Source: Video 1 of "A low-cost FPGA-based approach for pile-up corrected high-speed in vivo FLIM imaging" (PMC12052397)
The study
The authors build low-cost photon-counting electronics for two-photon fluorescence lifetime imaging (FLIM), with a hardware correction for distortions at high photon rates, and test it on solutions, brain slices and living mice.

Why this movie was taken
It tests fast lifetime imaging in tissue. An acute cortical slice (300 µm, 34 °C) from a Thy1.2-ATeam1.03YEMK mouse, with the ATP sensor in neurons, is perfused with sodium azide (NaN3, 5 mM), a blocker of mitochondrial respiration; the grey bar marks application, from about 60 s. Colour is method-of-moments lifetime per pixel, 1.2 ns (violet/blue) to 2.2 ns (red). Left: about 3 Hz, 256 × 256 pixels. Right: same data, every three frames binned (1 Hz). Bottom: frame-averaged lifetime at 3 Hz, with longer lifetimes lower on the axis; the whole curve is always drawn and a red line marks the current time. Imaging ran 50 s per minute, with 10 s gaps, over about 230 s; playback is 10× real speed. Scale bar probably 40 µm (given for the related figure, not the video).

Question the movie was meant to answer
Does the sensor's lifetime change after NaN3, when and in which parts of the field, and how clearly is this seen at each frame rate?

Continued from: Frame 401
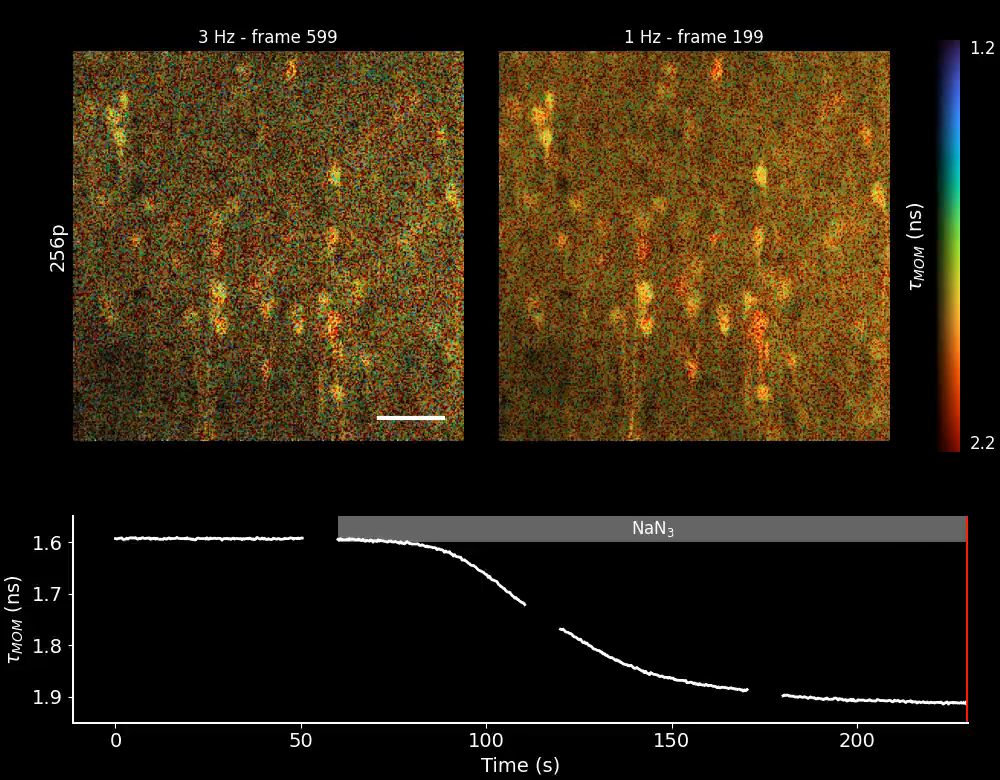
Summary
Cortical neurons make most of their ATP by mitochondrial respiration and spend much of it on ion pumping and synaptic transmission. Their ATeam sensor shows this balance: lifetime lengthens as ATP falls. Before azide, supply matched use, and the field average held at about 1.59 ns for 50 s. Azide was applied from about 60 s. The average crept up from about 70 s and bent clearly at about 80–85 s, a delay that probably combines drug delivery with phosphocreatine and glycolytic buffering. Scattered somata lost ATP first, the neuropil followed, and other somata lagged. Loss was fastest at about 100–110 s (about 5.5 ps per second), and half the total change was passed in the recording gap near 117 s. By 134 s the average was about 1.82 ns and the neuropil had lengthened throughout. The rise slowed to about 1.90 ns at 187 s and 1.91 ns at 230 s. This plateau may mean that glycolysis meets a reduced demand, or that the sensor is nearly ATP-free; glucose removal was added to azide to stop ATP synthesis fully in optic nerves of this mouse line (PMC7704050).

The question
Yes: lifetime lengthens by about 0.32 ns after NaN3, and the movie shows this clearly. In the field average the change is plain about 20–25 s after application (frame 225), accelerates by frame 282 and is field-wide by frame 341. Leading somata are already 0.03–0.06 ns longer at frame 225, when the neuropil has gained 0.01 ns. Of about 40 bright responding somata, 12 passed half of their own change by about 106 s and 8 only at 124 s or later; the neuropil passed it by about 120 s, without a visible front. A few initially long-lifetime somata change little. The 3 Hz average resolves the timing well. Individual 3 Hz images show the large shift and bright somata, but noise hides small or late changes; 1 Hz images show cell differences better. Timing is limited by the recording gap and by movement: the tissue shifts by several micrometres after about 107 s and stretches by about 1.5% along one axis by the end, from slippage, bending or swelling. One slice without a vehicle control cannot establish reproducibility or cause, and the companion 128 × 128 video appears to be the same recording at coarser pixels, not a replicate.

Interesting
First, neurons lose ATP in a wide order. Two adjacent somata show it best: the lower passes half of its change at about 105 s, the upper at about 131 s. Similar drug exposure suggests different reserves or demand. Starting lifetime predicts the order only weakly, and sensor saturation is an unlikely cause, because in slice neurons at room temperature the sensor is half-occupied near resting ATP (PMC7186936). The order is fairly certain, its cause is not. Inhibiting glycolysis, creatine kinase or Na⁺/K⁺-ATPase in separate slices should alter the spread of delays.

Second, some somata change rank against the neuropil. The cluster near the slice region's upper edge starts level with it or slightly longer (frame 0) but ends shorter (frames 341–599), so a shorter baseline cannot explain its lag. These cells may retain more ATP. Their range is also compressed at both ends, as a fixed share of unresponsive sensor or background would produce, and acidity could shorten lifetime slightly. Confidence is moderate. Sensor-free slices, an ATP-insensitive sensor and glucose removal at the end would test this.

Third, the large soma starts near 2 ns and barely responds, and a few other bright, long-lifetime somata move by less than 0.1 ns. Most of the large soma's pixels lie below the top of the display scale, so clipping does not explain it. It may already be ATP-poor from slicing injury, or carry unresponsive sensor; autofluorescence was negligible in lifetime imaging of sensor-free optic nerve (PMC7704050) but was not tested here. Confidence is low. A viability dye, spectral imaging and comparison with in vivo neurons would help.

